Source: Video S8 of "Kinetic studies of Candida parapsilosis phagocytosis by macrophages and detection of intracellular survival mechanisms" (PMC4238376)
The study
The authors use live-cell spinning-disk confocal microscopy to compare how mouse and human macrophages deal with three yeast species, Candida albicans, C. glabrata and C. parapsilosis, following macrophage migration, engulfment and the fate of the host cells.

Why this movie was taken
It is one of a set following individual encounters between J774.1 mouse macrophages and live C. parapsilosis (strain CLIB 214). The fungus here is unlabelled (no GFP), added at about 3 fungal cells per macrophage, at 37°C and 5% CO2. C. parapsilosis can grow as yeast or as pseudohyphae. LysoTracker Red DND-99 (red) marks acidic compartments of the macrophages. Four panels side by side, apparently of one field: red channel, transmitted light, the two merged, and a grey panel that is blank in the first and last frames. Images were taken with a 40x oil objective; co-incubations were filmed over 6 h, but the frame interval and this clip's exact time span are not given. No clock or scale bar is visible.

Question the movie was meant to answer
What happens to the macrophages and to the fungal cells, outside or inside them, during co-incubation?

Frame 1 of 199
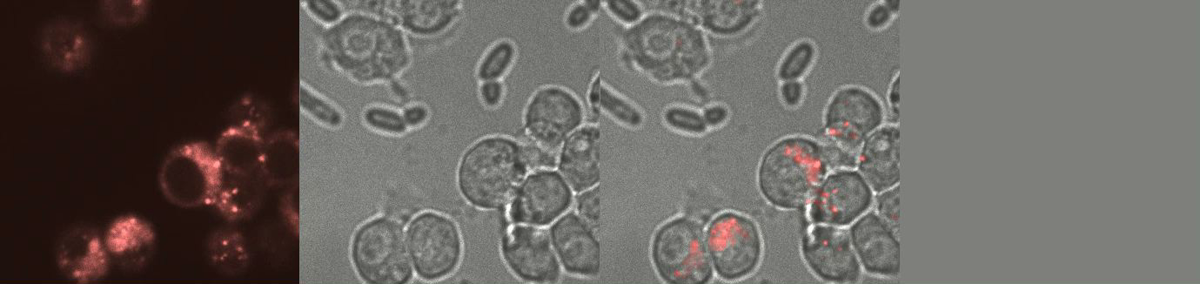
J774.1 macrophages are professional phagocytes sharing this field with live *C. parapsilosis*. In such cells, receptors such as dectin-1 and mannose-binding lectins recognise fungal wall glucans and mannans, and actin pushes membrane around the particle. The resulting phagosome then fuses with endosomes and lysosomes, while V-ATPase pumps in protons. LysoTracker, a weak base trapped where pH is low, reports those acidic compartments but not their enzyme activity or killing. The experiment asks which side gains: whether macrophages find, engulf and contain the yeast, or whether the yeast keeps dividing, outside or within them.

At this point the two sides look largely separate. Several elongated yeasts lie free between the macrophages, some as mother-bud pairs, so they have been growing; none is clearly inside a host cell. Most macrophages are rounded and packed against neighbours, but one spread cell extends a short process toward a nearby budding pair, perhaps probing it. Their acidic compartments are bright puncta and dense clusters pushed to one side of a large unlabelled space, probably the nucleus, though a non-acidic vacuole is possible. No LysoTracker ring surrounds a recognisable yeast, so there is no evidence yet of an acidified, fungus-containing phagosome. Loading varies between cells, which may partly reflect focal plane.

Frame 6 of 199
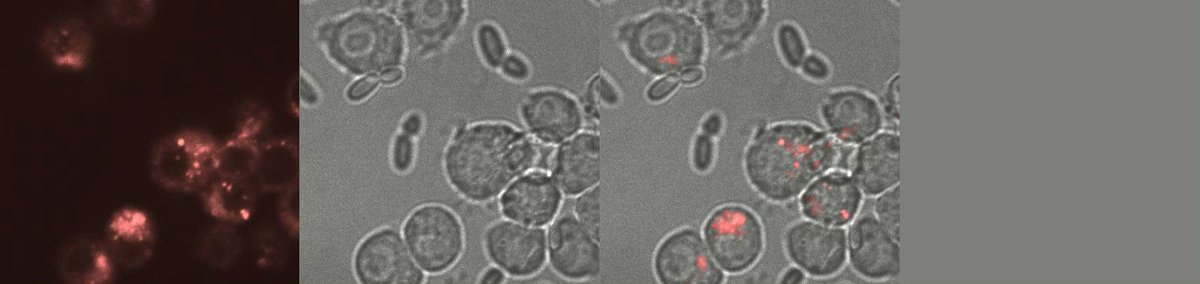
The macrophages are now making contact with the yeast. The spread cell's process is gone, and the budding pair it faced now lies against its surface. The pair pivots but stays attached through several frames, so it is probably tethered by receptors or pulled in as the process retracted. Contact is not yet uptake: both fungal cells remain outside, and no cup encloses them. Another budding pair comes into focus nearby, probably settling from the medium, while a third drifts free.

The large macrophage may already hold fungus. Within its acidic cytoplasm, a small round gap and then an elongated one open beside the presumed nucleus. The elongated gap matches a free yeast in size, and transmitted light shows oval outlines near that edge. A recent phagosome is likely, though a vacuole is possible. Its rim is only faint, so strong acidification is unproven. The same cell spreads wider while its diffuse LysoTracker signal resolves into fewer puncta, perhaps through lysosome redistribution or a focal shift.

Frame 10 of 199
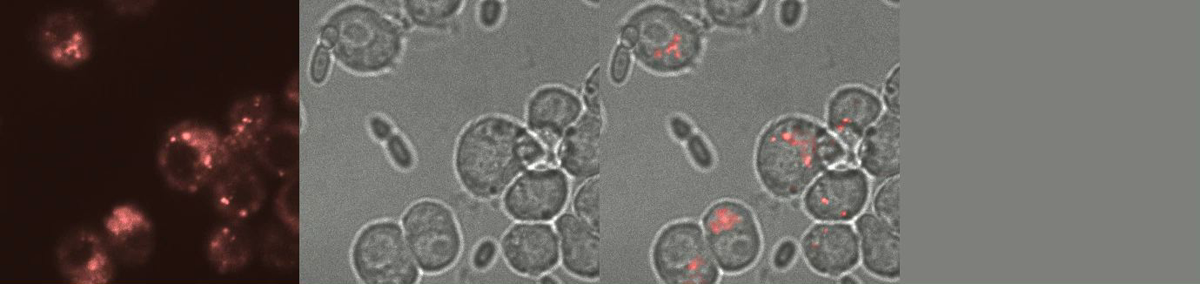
The upper macrophage still holds its budding pair but has not engulfed it. The pair stays beneath the cell through frame 8, then swings round the cell edge, overlapping it in frame 9. By frame 10 the small bud end lies against the macrophage while the elongated mother projects outward. Retained contact during such a swing suggests receptor tethering, with force from the moving macrophage surface or from fluid flow. The overlap could simply be yeast lying above or below the cell. Over the same frames the macrophage becomes rounder, and its LysoTracker puncta gather away from the contact, so no acidic compartment is visibly being delivered there.

The large macrophage probably still holds fungus. The extra gaps in its LysoTracker signal close over, but between frames 8 and 10 a rounded body about as wide as a yeast seen end-on sits at the margin facing its neighbours. That may be the same cargo tipped upright or shifted out of the confocal plane, although a yeast wedged between or above the cells could look alike. No acidic ring surrounds it. Its brightest puncta appear, vanish and shift between frames, fitting lysosomes moving through the focal plane. The free pair turns, and over so few frames any growth is too slight to call.

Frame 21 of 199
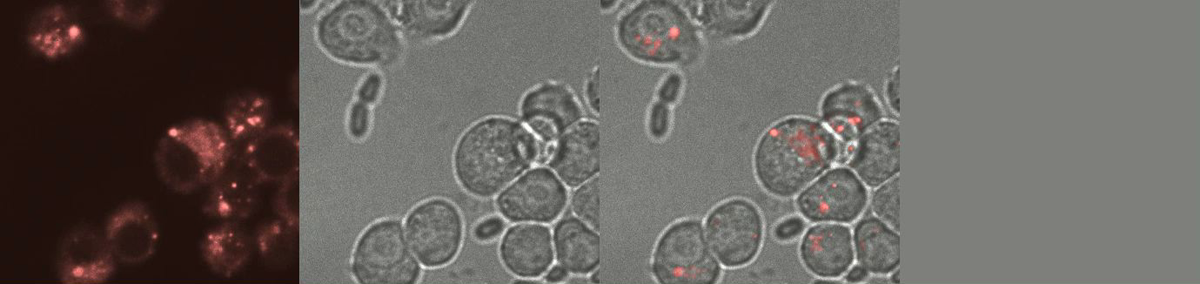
The upper macrophage has changed fungal partners without visibly engulfing either. Its attached budding pair goes out of focus at frame 12 and is missing from the contact site by frame 14. No yeast outline or acidic ring appears inside, so detachment out of focus is likelier than uptake, and my tethering reading now looks too strong. The cell then pushes out a blunt margin, probably an actin-driven lamella or ruffle. The formerly free pair tumbles toward it, touches or nearly touches at frame 19, then swings below it. Drift explains the tumbling; whether the protrusion responds to fungal cues is unproven. This pair is alive and growing: end to end it lengthens by about 9% between frames 10 and 21 as the smaller cell catches up with its partner.

A single yeast now lies wedged against the lower macrophages, still outside them.

The large macrophage keeps its acidic compartments beside the presumed nucleus, the usual lysosome position near the microtubule-organising centre. The rounded, refractile body stays at its neighbour-facing margin through frame 20, consistent with held fungus, but without an acidic ring. One bright vesicle recurs at the nuclear flank, too small to hold a whole yeast. Elsewhere, puncta clusters change between frames, probably through lysosome movement and focus.

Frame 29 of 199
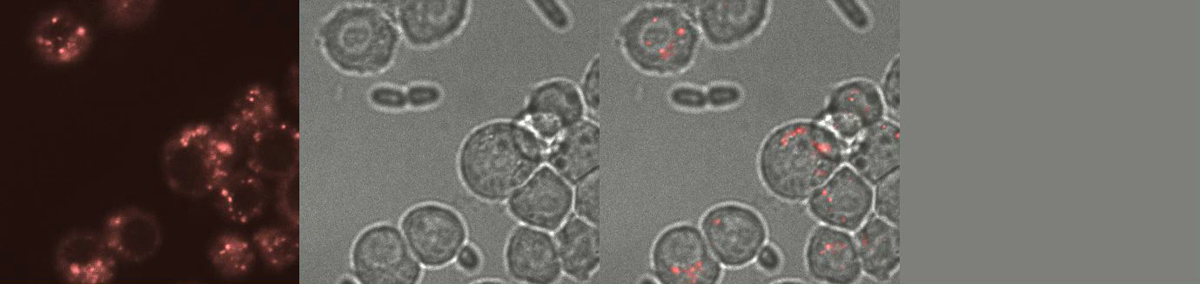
The upper macrophage fails to capture its second budding pair. Its blunt margin withdraws by frame 22 and the pair separates, then turns in the open gap as a freely floating particle would. The macrophage keeps an angular, ruffled edge, so its cortex is probably still active, but no directed pursuit is visible.

The single yeast is not held either, despite my calling it wedged: it pivots along the lower macrophages and by frame 28 rests against a different one, still outside. Such loose contacts suggest weak or brief receptor engagement.

In the large macrophage, granular LysoTracker signal gives way by frames 25–28 to two bright, elongated acidic bodies, one at the nuclear flank and one toward its neighbours. The flank body looks like a string of smaller vesicles by frame 29, favouring clustered lysosomes over a single compartment, though focus contributes. No yeast outline matches either body, so phagosome acidification remains unproven.

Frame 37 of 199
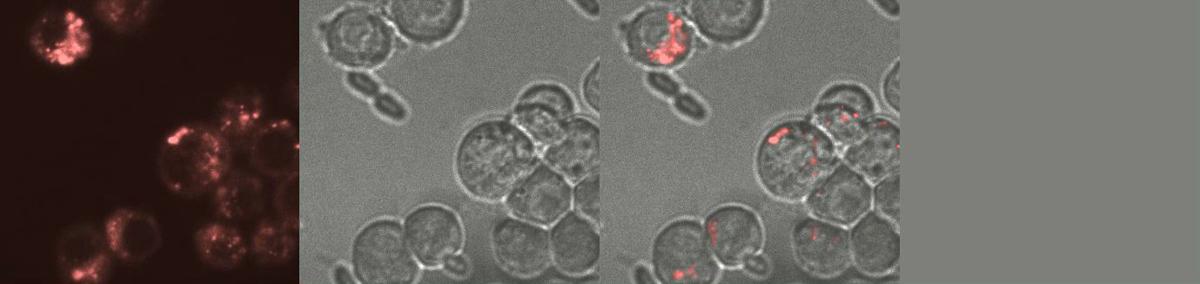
The upper macrophage is gathering its acidic compartments into a dense mass around one side of its presumed nucleus. Its scattered LysoTracker puncta brighten at frame 30, dim at 32, then stay abundant from 33 and form a crescent by 37. Lysosomes probably converged by microtubule transport, though focus likely adds to the apparent gain. The budding pair drifts back and by frame 37 meets this macrophage end-on, on a side the crescent reaches. Because clustering began before this contact, it is not clearly a response to it. No cup or fungus-containing acidic compartment is visible.

The large macrophage now keeps one compact acidic body at the nuclear flank from frame 32 onward, while the body facing its neighbours fades. This persistence weakens my vesicle-string reading; tight clustering or lysosome fusion could explain it.

The single yeast remains with its latest macrophage and now overlaps the cell margin. That could be early engulfment or simply yeast above or below the cell; LysoTracker lies mainly on the opposite side.

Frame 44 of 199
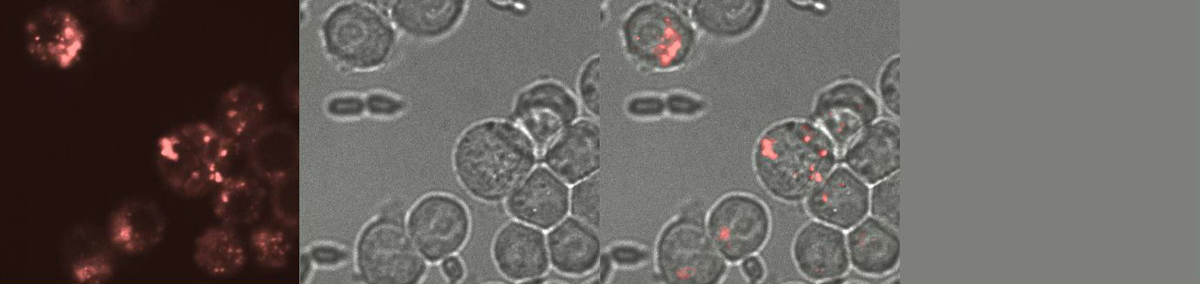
The yeasts outside are growing while the macrophages fail to take them up. The budding pair leaves the upper macrophage by frame 38, although that cell still pushes thin ruffles toward it at frames 40–42 without enclosing it. The pair has lengthened by about 5% since frame 37, and by frame 44 one cell narrows to a point at its free end, the first sign of a new bud. The macrophage's LysoTracker crescent stays on the same side after the yeast has gone, with its puncta regrouping into larger blobs, which supports lysosome clustering that does not depend on this contact.

In the large macrophage, the nuclear-flank body gains lobes at frame 41, shows separate pieces at 42 and becomes a bulky, notched mass by 44. This favours a cluster of vesicles being rearranged, probably by microtubule motors, over the single fused compartment I considered. Around frames 40–42 other acidic puncta border an oval gap near the neighbours, where transmitted light also shows an oval outline. Lysosomes may be docking around an engulfed yeast, but they form no complete ring. Puncta also enter the space I took for the nucleus, perhaps as the cell approaches mitosis.

The single yeast is now clearly outlined outside the lower macrophage, making my early-engulfment reading unlikely.

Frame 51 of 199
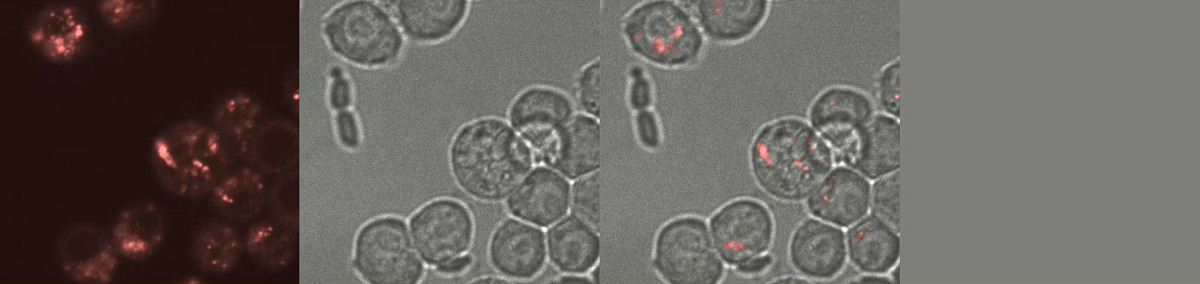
The free budding pair is making a new bud beside the upper macrophage. The narrowed tip at one end becomes a distinct small knob by frames 48–51, and the whole unit lengthens by about 10% across this interval. It turns close to the macrophage without being captured, so extracellular *C. parapsilosis* is proliferating here.

The upper macrophage changes shape while its lysosomes spread out again. From frame 46 the rounded cell becomes angular and elongated, ending with a tapered margin against the neighbouring macrophage, probably through actin remodelling at its cortex. Its dense LysoTracker crescent breaks into blobs at frame 45, regathers briefly, then by frames 49–51 lies as many puncta around the presumed nucleus. The clustering was therefore reversible; motor transport, cell rotation or focus could each contribute.

In the large macrophage, the notched acidic mass draws out into a narrow chain of joined bodies, again favouring clustered vesicles. On its other side, by frame 50, puncta border an oval gap about the size of a yeast, so a fungus-containing compartment with lysosomes around it is plausible.

The single yeast lies lengthwise along the lower macrophage's edge and tapers at one end, which could be an early bud or tilt. No cup or acidic ring surrounds it.

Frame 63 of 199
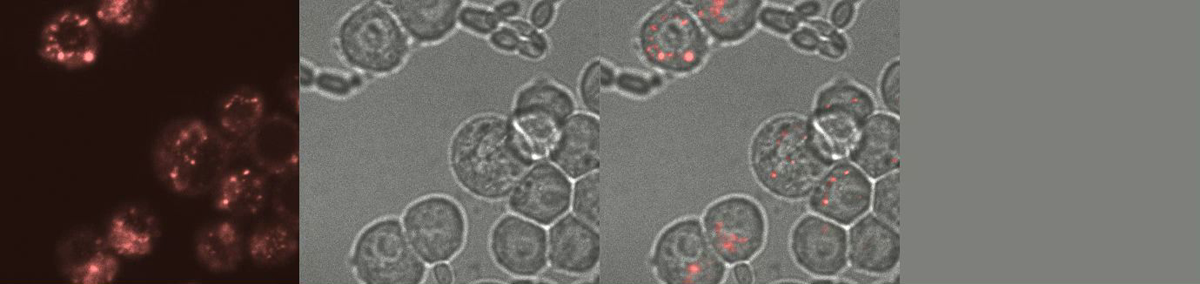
Fungal numbers near the macrophages rise through both growth and arrival. The original pair, still outside, gains a second bud at its opposite end from about frame 53, and the unit is about 14% longer by 59 than at 51 before drifting partly out of the field. From frame 57 a cluster of elongated *C. parapsilosis* cells enters beside the upper macrophage's neighbour and by 63 lies against or very near it. Its joined, branching cells suggest that daughters stayed attached after budding, possibly as early pseudohyphae. The single yeast shifts to the junction between the two lower macrophages, where it remains outside.

The large macrophage now shows stronger signs of engulfed fungus. Oval outlines of yeast size lie across its interior from frame 53, and at 57–61 LysoTracker forms a thin rim with brighter beads around a hollow of similar size. This fits lysosomes fused with or docked on a fungal phagosome, though a large acidic vacuole could look alike. The flank cluster blurs at 59 and is gone by 61, probably moving out of focus, though dispersal is possible.

The upper macrophage rounds up again. Its lysosomes crowd into a crescent at 57, then spread around the presumed nucleus, with two large round acidic bodies by 63 that match no yeast.

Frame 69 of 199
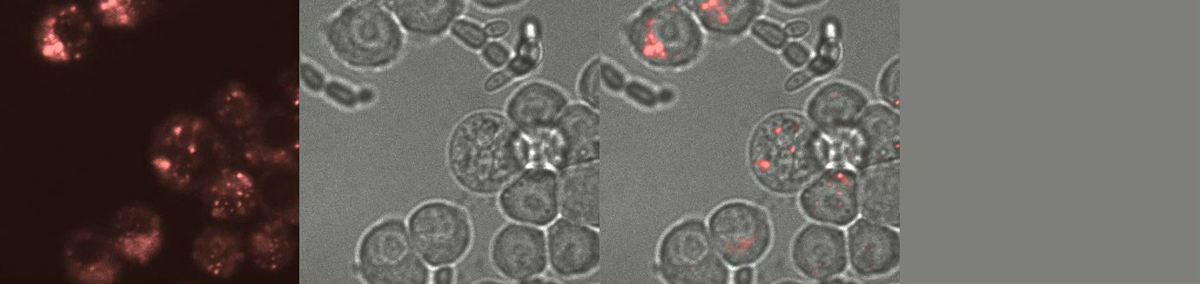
The large macrophage contains what looks like a short fungal chain. At frame 65 LysoTracker faintly outlines an elongated hollow inside it, matching a long outline in transmitted light. By frame 67 elongated oval cells lie joined end to end across its interior, with a bright acidic body at their joint. Their form matches the budding yeasts outside. They could in principle lie above or below the cell, but the matching LysoTracker outline favours an engulfed chain in a weakly acidified or tightly fitting phagosome. Bright acidic bodies return from frame 68, including one near the free margin, which argues against lasting loss of acidity.

The upper macrophage is drawing its acidic compartments into a tight group on one side of the presumed nucleus. Its two large bodies become a lobed band at frames 64–67, resolve into several rounded vesicles at 68, then pack together by 69 as the cell broadens. This favours clustering of enlarged lysosomes over stable fusion into two bodies; cell rotation and focus also contribute.

Outside, the small terminal cell on the free chain rounds into a clear bud by 69, a continuation of its growth. The fungal cluster opens and swings while its cells stay joined. The single yeast remains outside at its junction.

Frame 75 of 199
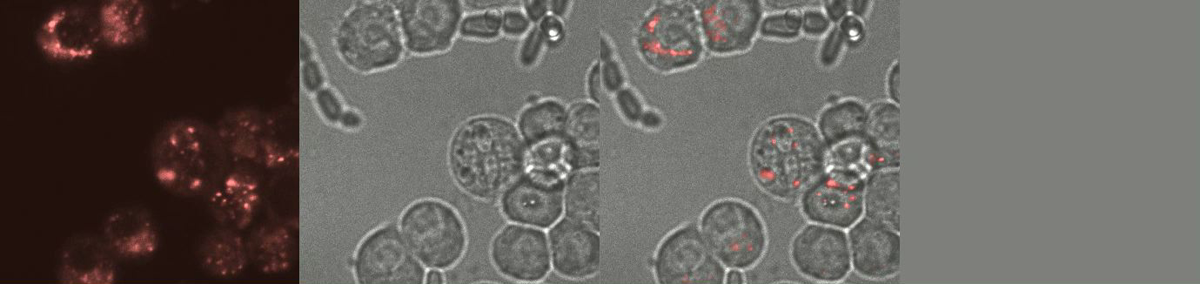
The neighbouring macrophage now appears to hold the fungal cluster by one end. The terminal cell stays at or near its margin while the rest swings outward, reaching the lower macrophage group at frames 72–74, then folds back by 75. A pivot fixed at one end suggests receptor tethering. The chain's length may make it hard to enclose, and no cup forms around it.

The free chain keeps growing: its terminal bud is larger at frame 74 than at 69 and is still joined to its mother, so incomplete separation is turning the original pair into a chain of about four cells.

The large macrophage still shows oval and parallel outlines of fungal width running through its middle at frames 72–75, consistent with the engulfed chain, though its granular cytoplasm blurs their limits. Its acidic body near the free margin persists, dimming only at 74, so it is a lasting vesicle or tight cluster, and no yeast outline matches it.

The upper macrophage's packed lysosomes separate into a few bodies by frames 71–72, then line the side of the presumed nucleus as a beaded crescent by 75. This again fits reversible clustering, probably by microtubule motors, with focus contributing. The single yeast stays outside at its junction.

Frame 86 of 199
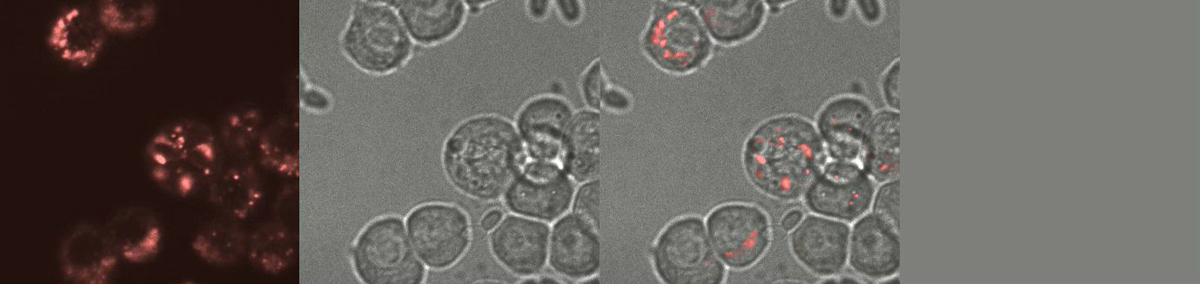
The large macrophage appears to be turning, carrying its acidic compartments and probably its fungal cargo with it. By frame 79 it contains several bright LysoTracker bodies near its rim. From 79 to 84 the free-margin body swings to the cell's underside, while those on its two flanks shift in the same rotational direction. The elongated outlines inside also change orientation in that direction, lying across the cell by 85–86. Such coordinated movement favours rotation of the cell or its cytoplasm over independent motor transport. The brightest bodies match no yeast, but at frame 79 a fainter beaded rim surrounds a hollow of yeast size.

The fungal cluster slides out of view between frames 79 and 86 with its end cell still beside the neighbouring macrophage, which ruffles there at 77–80. Whether that cell ever lets go cannot be seen. The free chain is also leaving the field.

The yeast at the lower junction is now two cells long: as it crosses the lower macrophage's edge at 81–83 a second cell is joined to it. It then lies on that cell's far side by 84–86, so the passage was not engulfment. The macrophage's LysoTracker crescent was already forming before the crossing, so it is not clearly a response to it.

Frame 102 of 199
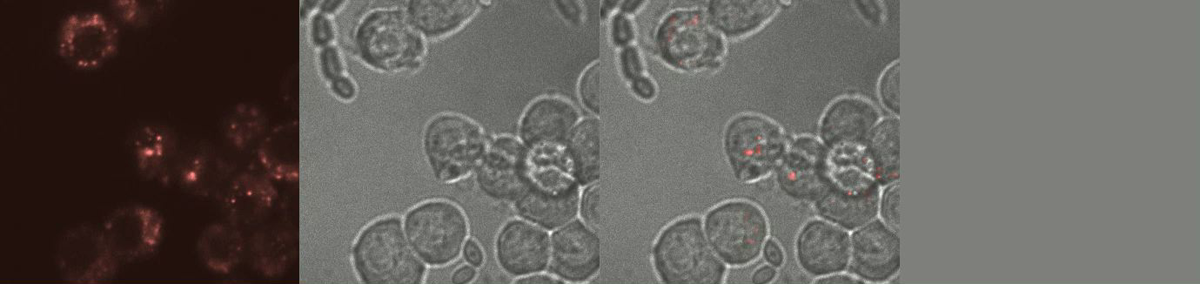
The large macrophage is dividing with a fungal chain inside it. At frames 95–97 joined elongated cells stretch across roughly three-quarters of its width. The cell notches at 98 and a furrow pinches its middle by 99, leaving two lobes joined by a narrow waist at 102. A contracting actomyosin ring normally drives such cleavage; whether the daughters have separated is unclear. Long outlines run through the larger lobe toward the waist at 99–101, so the chain may lie in the path of the furrow. LysoTracker-positive bodies regroup on one side by 97 and appear in both lobes from 99, so both receive acidic compartments, though fewer are now in focus. In hindsight, the cell's large rounded form and rotation could reflect mitosis, so its unlabelled space was not necessarily an intact nucleus at that stage.

The lower two-celled yeast stays outside its macrophage, one cell tipping upright at times as it shifts along the margin.

A multicelled chain drifts in beside the upper macrophage without being captured. It is probably the earlier free chain returning, with its terminal bud grown to nearly full size. The macrophage's lysosomes pack tightly at 99, then ring the presumed nucleus by 102, again reversibly.

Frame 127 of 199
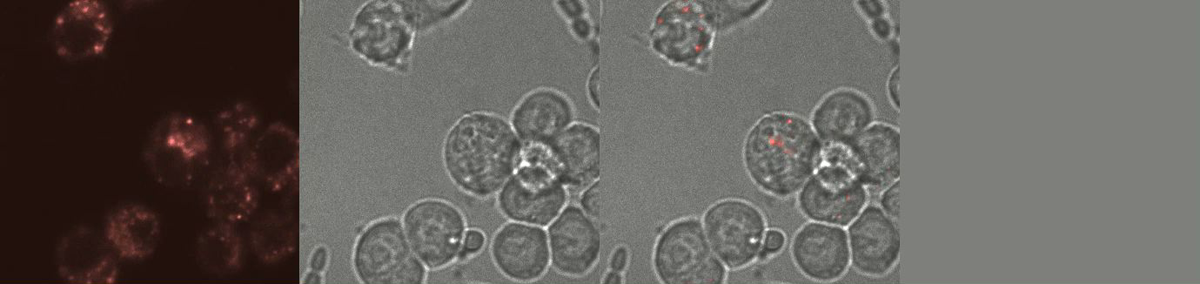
The large macrophage has apparently failed to complete division. Its two lobes stay distinct through frame 109, then join in one continuous outline at 110 and round up by 112, about a dozen frames after the furrow began. The cell remains single through 127. Furrow regression would explain this and would probably leave a binucleate cell, though the nuclei cannot be counted. At frames 106–108 elongated outlines cross the waist from one lobe to the other, so the engulfed chain probably held the daughters together. In J774.1 macrophages containing *C. albicans*, about 36% of divisions failed against 1% without fungus, always with hyphae spanning both daughters (PMC3430961). The fungal outlines then become hard to distinguish. The two groups of acidic bodies come together along one margin by 112–115, then form a single cluster by 119–127, supporting a shared cytoplasm.

The lower yeast stays at its macrophage's edge as a two-celled unit. One cell stands upright and looks dark or refractile at 119 and 126, while at 122–124 both lie end to end along the margin. This is tilting of the pair, without a cup.

The upper macrophage grows a ragged, pointed margin, yet the nearby fungal chain leaves uncaptured.

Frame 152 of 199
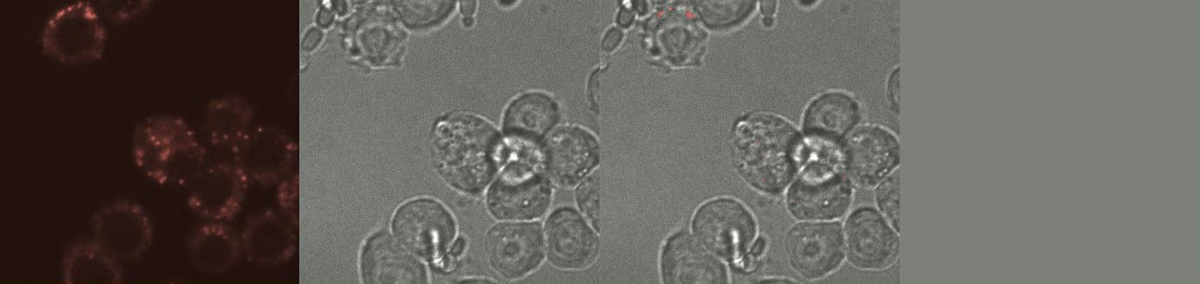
The large macrophage stays one cell and is redistributing its acidic compartments, which supports failed cytokinesis. Its single LysoTracker cluster broadens by frame 131, then stretches toward its neighbours at 135. From 144 to 152 it gives way to scattered puncta, many near the rim, while the cell tapers at its free side. Lysosomes are probably moving outward along microtubules as the cell leaves mitosis and respreads, though focus contributes to the dimming. Rounded dark gaps open within the LysoTracker area at 139–148, and from 146 oval outlines press against the tapering free margin. These fit fungal cells reappearing inside, in compartments without a strong acidic ring, though vacuoles are possible. Two nuclei cannot be resolved.

The yeasts on the lower macrophage are multiplying outside it. A small third cell appears on the pair by about 131–133, and three, probably four, cells line the margin by 140–142. From 139 the chain's end looks very refractile, and by 152 it overlaps the cell, most simply because the chain is tipping over it. No cup or acidic ring surrounds it.

The upper macrophage forms a knobbly margin at 139, smooths by 144–148, then roughens again, fitting reversible ruffles or blebs. Fungal chains gather nearby without visible capture.

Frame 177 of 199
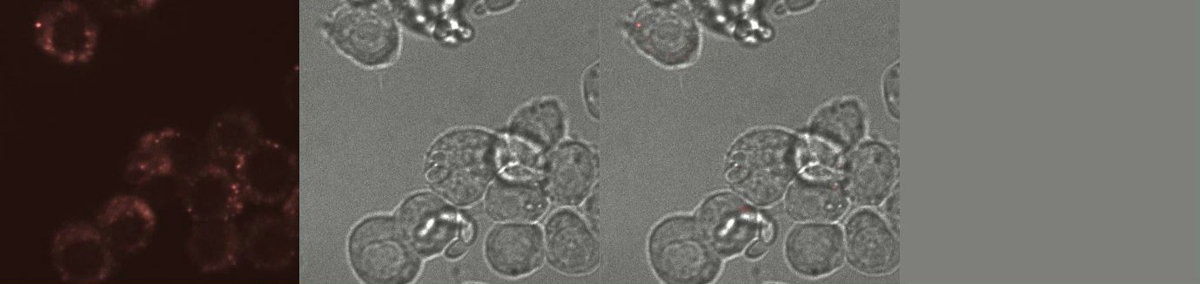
The lower macrophage still fails to engulf the fungal chain growing on its surface. A refractile arm of the chain sweeps across this cell and its neighbour at frames 153–155, then the chain lies outside the margin again at 156–160, about four cells long. That passage was the chain tipping and swinging, and a curved arm folds over the cell again at 175–177. The macrophage's acidic compartments pack along one side by 169 and form a broad crescent reaching the contact side by 177. This could deliver lysosomes there, but it resembles earlier reversible clustering, and no cup or acidic ring is visible.

The large macrophage holds oval, yeast-sized bodies at its free margin throughout. They become sharper, and at frame 171 one bulges beyond the cell's outline, as a growing chain pushing on the membrane would. Holes in the LysoTracker signal match them at 164–171, with diffuse acidic signal around but no distinct ring. From 160 its lysosomes draw from the rim into one half of the cell, beside a broad unlabelled region that is probably nuclear.

Yeasts line the upper macrophage's edge at 165, then lie in a thick clump beside it. The macrophage ruffles on the opposite side, so its protrusion is not clearly aimed at capture.

